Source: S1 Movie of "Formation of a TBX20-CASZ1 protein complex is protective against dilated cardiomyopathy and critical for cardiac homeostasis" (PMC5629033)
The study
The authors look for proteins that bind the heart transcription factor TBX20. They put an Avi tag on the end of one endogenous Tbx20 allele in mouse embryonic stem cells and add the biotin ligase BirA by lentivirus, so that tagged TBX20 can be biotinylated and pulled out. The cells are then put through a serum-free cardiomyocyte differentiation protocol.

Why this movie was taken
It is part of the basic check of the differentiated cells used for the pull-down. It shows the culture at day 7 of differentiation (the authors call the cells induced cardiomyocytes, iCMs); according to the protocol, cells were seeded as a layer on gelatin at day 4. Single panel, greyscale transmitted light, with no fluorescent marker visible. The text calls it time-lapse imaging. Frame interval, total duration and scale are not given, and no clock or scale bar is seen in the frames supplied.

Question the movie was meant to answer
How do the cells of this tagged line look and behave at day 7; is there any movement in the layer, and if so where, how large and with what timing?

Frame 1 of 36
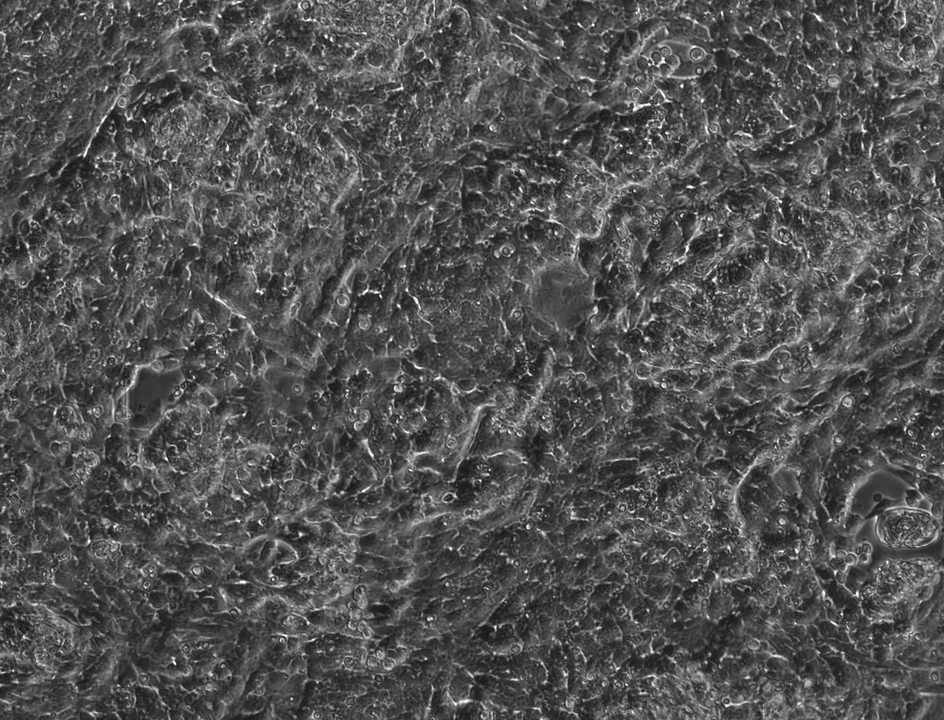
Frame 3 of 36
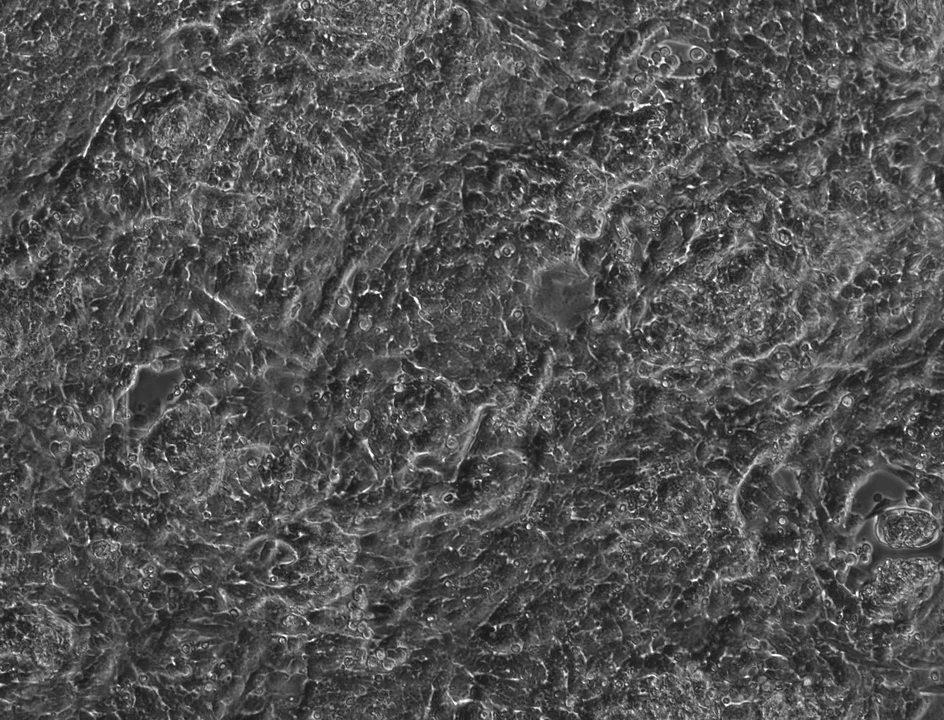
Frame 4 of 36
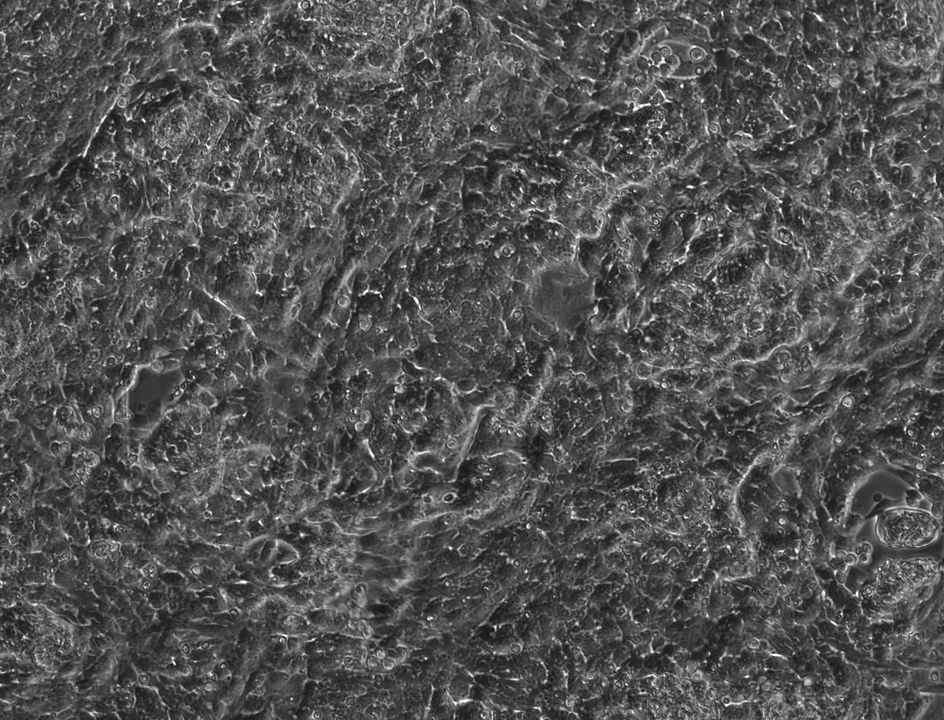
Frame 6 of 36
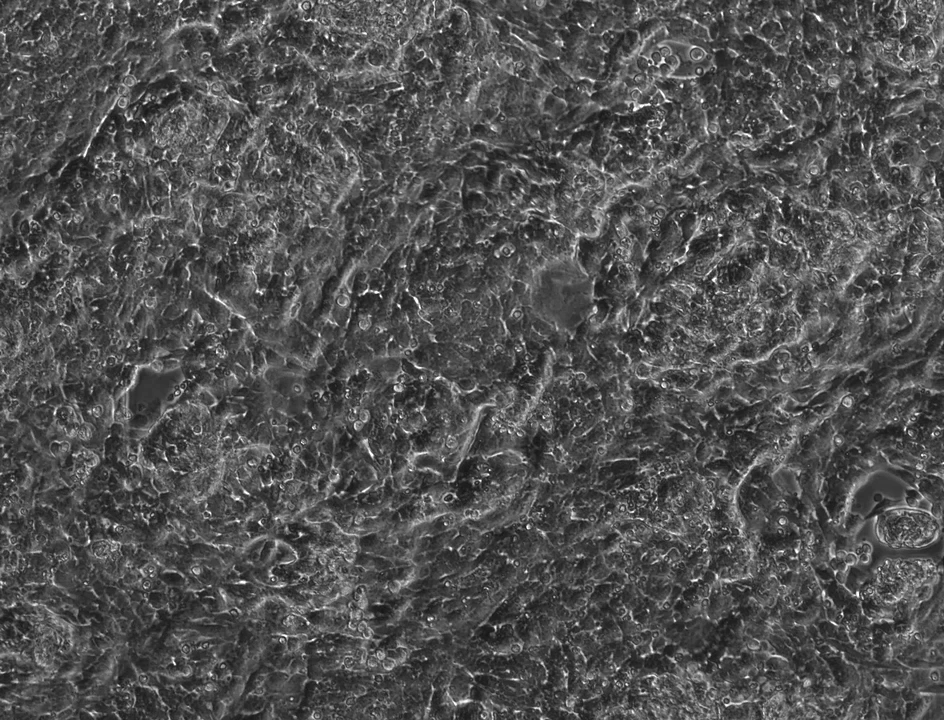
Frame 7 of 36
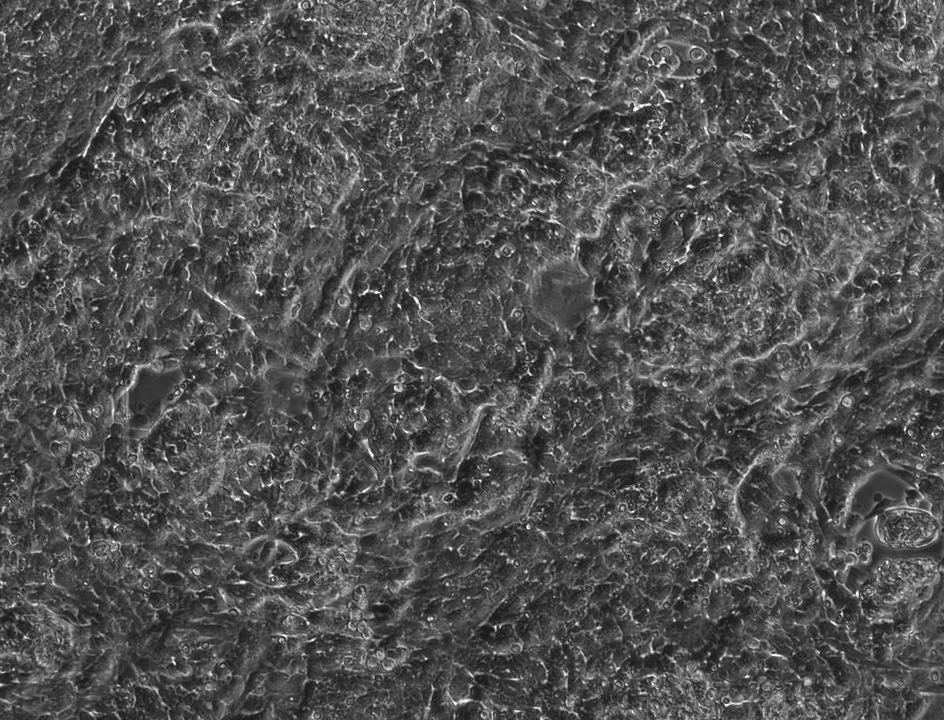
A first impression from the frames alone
Contraction circles the sheet in a fixed order for eight turns, like a rotating wave (possible re-entry). Seen: the regions shorten in turn, neighbours overlap in time, opposite sides are about half a cycle apart, and the order repeats about every 4.4 frames without a skipped group. The background leads one to expect ordinary beating, in which a sheet spreads outward from a pacemaker or twitches nearly together. Established: slow conduction in immature cardiomyocyte layers favours re-entry. Inference: excitation re-enters round a closed path through gap junctions, so no pacemaker need drive it. A pacemaker feeding a one-way path could look alike, and sampling at 4 to 5 frames per turn leaves the direction less certain than the sequence. If it is re-entry, the beat rate of this culture reports path length and conduction speed, not intrinsic automaticity, which matters when beating is used as a quality check.

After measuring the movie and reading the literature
Beating circles a heart-cell sheet without pausing
In one filmed culture of mouse heart cells made from stem cells, contraction runs round the sheet once per beat for about eight beats, which fits one electrical wave chasing its own tail better than a pacemaker setting each beat, although no electrical recording was made.

The movie was posted to show that day 7 cardiomyocytes beat. They do, but most of the sheet neither twitches together nor spreads from one visible spot. Shortening passes from patch to patch and is back at its start as the next turn begins. This is one circuit, in one movie, for about eight turns. No cut, shock, voltage or calcium record exists, so what drives it is inferred.

The difficulty is sampling: 4.4 frames per beat. Because the period is not a whole number of frames, the 36 frames land at many points of the cycle. Folding them at 4.37 frames (95% of motion variance) rebuilds a clean twitch for each patch and separates muscle that shortens from neighbours merely stretched.

Sixteen sites round the sheet peak in order from 0.04 to 0.99 of a cycle and close on themselves, with no step above 0.135, in 15 of 15 reruns on halves, alternate frames and tracking windows. As I had picked those sites by eye, I repeated the test on every tile that passed a fixed threshold. Winding was one full cycle in 15 of 15 rings, and a clockwise rotor fitted far better (0.916) than any focal wave (0.645); none of 400 shuffles reached it. The picture is not perfect: five rings, mostly the innermost, contain one backward step, and one of nine patches has a gradient against the turn.

The field is not one unit. Two lower patches beat about a fifth faster, at 0.272 and 0.276 per frame, and do not share the small rate drift common to all sixteen loop sites. So the drift is biological, and patches outside the circuit look different, as they should.

Re-entry is the simplest cause (80%). A pacemaker needs one-way block and a path delay near one beat; none of six large patches has its earliest point inside it, but a focus in quiet tissue would be missed. Clockwise is likely, since shortening is faster than relaxation at 15 of 16 loop sites, yet aliasing could reverse it.

The source passages and Figs 1 and 2 show no wave analysis; the PSD supplements could not be opened. The other movies are, by title, of adult mice (S2 opened), so there is no replicate or untagged control. Spontaneous re-entry in cultured heart cells is well known (PMC4452796), and contraction spirals in rat cultures were published in 2004 (title only). This is an unreported new instance of a known behaviour. Calcium imaging with a cut or a single shock would decide.

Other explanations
1. Pacemaker feeding a one-way C-shaped path with delay near one cycle (about 13%). Not excluded: needs an intervention. For: a hidden focus in quiet tissue is possible. Against: a simple focal wave fits poorly (0.645, within its own null, p 0.24); 6 of 6 large patches lack an interior earliest point; no jump on the loop over 0.135 cycle.
2. Chain of weakly coupled oscillators locked as a rotating phase wave (about 5%). Same map; needs cutting or pacing; untested.
3. Unlinked patches in chance order (<1%). 0 of 400 shuffles matched; sites drift together.
4. Passive tugging (<1%). Present at inverted sites, but excluded by using only actively shortening tiles; it gives sign flips, not graded phase.
5. Sampling artefact (<2% for the sequence; about 10% for direction). Halves and odd/even frames agree, 15 of 15.
6. Drift, focus, brightness or repeated frames: excluded.

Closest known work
PMC4452796 (opened, passages) is nearest: spontaneous re-entry in neonatal rat cardiomyocyte monolayers on glass, calcium mapping, stable 255 ms period, uneven speed round the path, core about 0.31 mm2. Same: spontaneous stable circuit in a plain monolayer. Differs: rat primary cells and dye; its phase-contrast films served for rate and activation sites.
PMC6004038 (opened): spontaneous microscopic re-entry in HL1-6 monolayers, mean core perimeter 1.5 mm. Differs: cell line, fluorescence.
PMC7070090 (opened): spontaneous re-entry in hiPSC cardiomyocyte rings sets beat rate (2.40 against 0.21 Hz). Differs: human cells, imposed ring, calcium.
PMC9830584 (opened): dye-free mechanical-wave mapping in hiPSC layers. It cites Hwang, Yea and Lee 2004, 'Regular and alternant spiral waves of contractile motion on rat ventricle cell cultures', so label-free contraction rotors already exist in print (title seen only), and Hwang 2005 (PMC1177368; could not be opened).
What is left as new: only this instance, in this mouse ES-derived TBX20-Avi culture, recovered from an undersampled check movie. Eight searches found no such report.

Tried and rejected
Double-angle displacement phase was patchy, because tethered tissue mixes neighbours. Raw divergence phase mixed active and stretched tissue; replaced by skew-selected shortening. A 0.257 cycles/frame fit at (860,150) is probably a harmonic alias; the periodogram gives about 0.229 there. The rounded bodies at (896,520) and (880,584) were poorly fitted (R2 0.17-0.28 and 0.61-0.73) and are not used. The extra -1 singularity at (920,496) vanished with smoothing. A first run of the unselected rotor-versus-focus test returned nothing and was rerun on one third of the tiles and coarser grids. Speed in real units not attempted: no scale or frame interval.

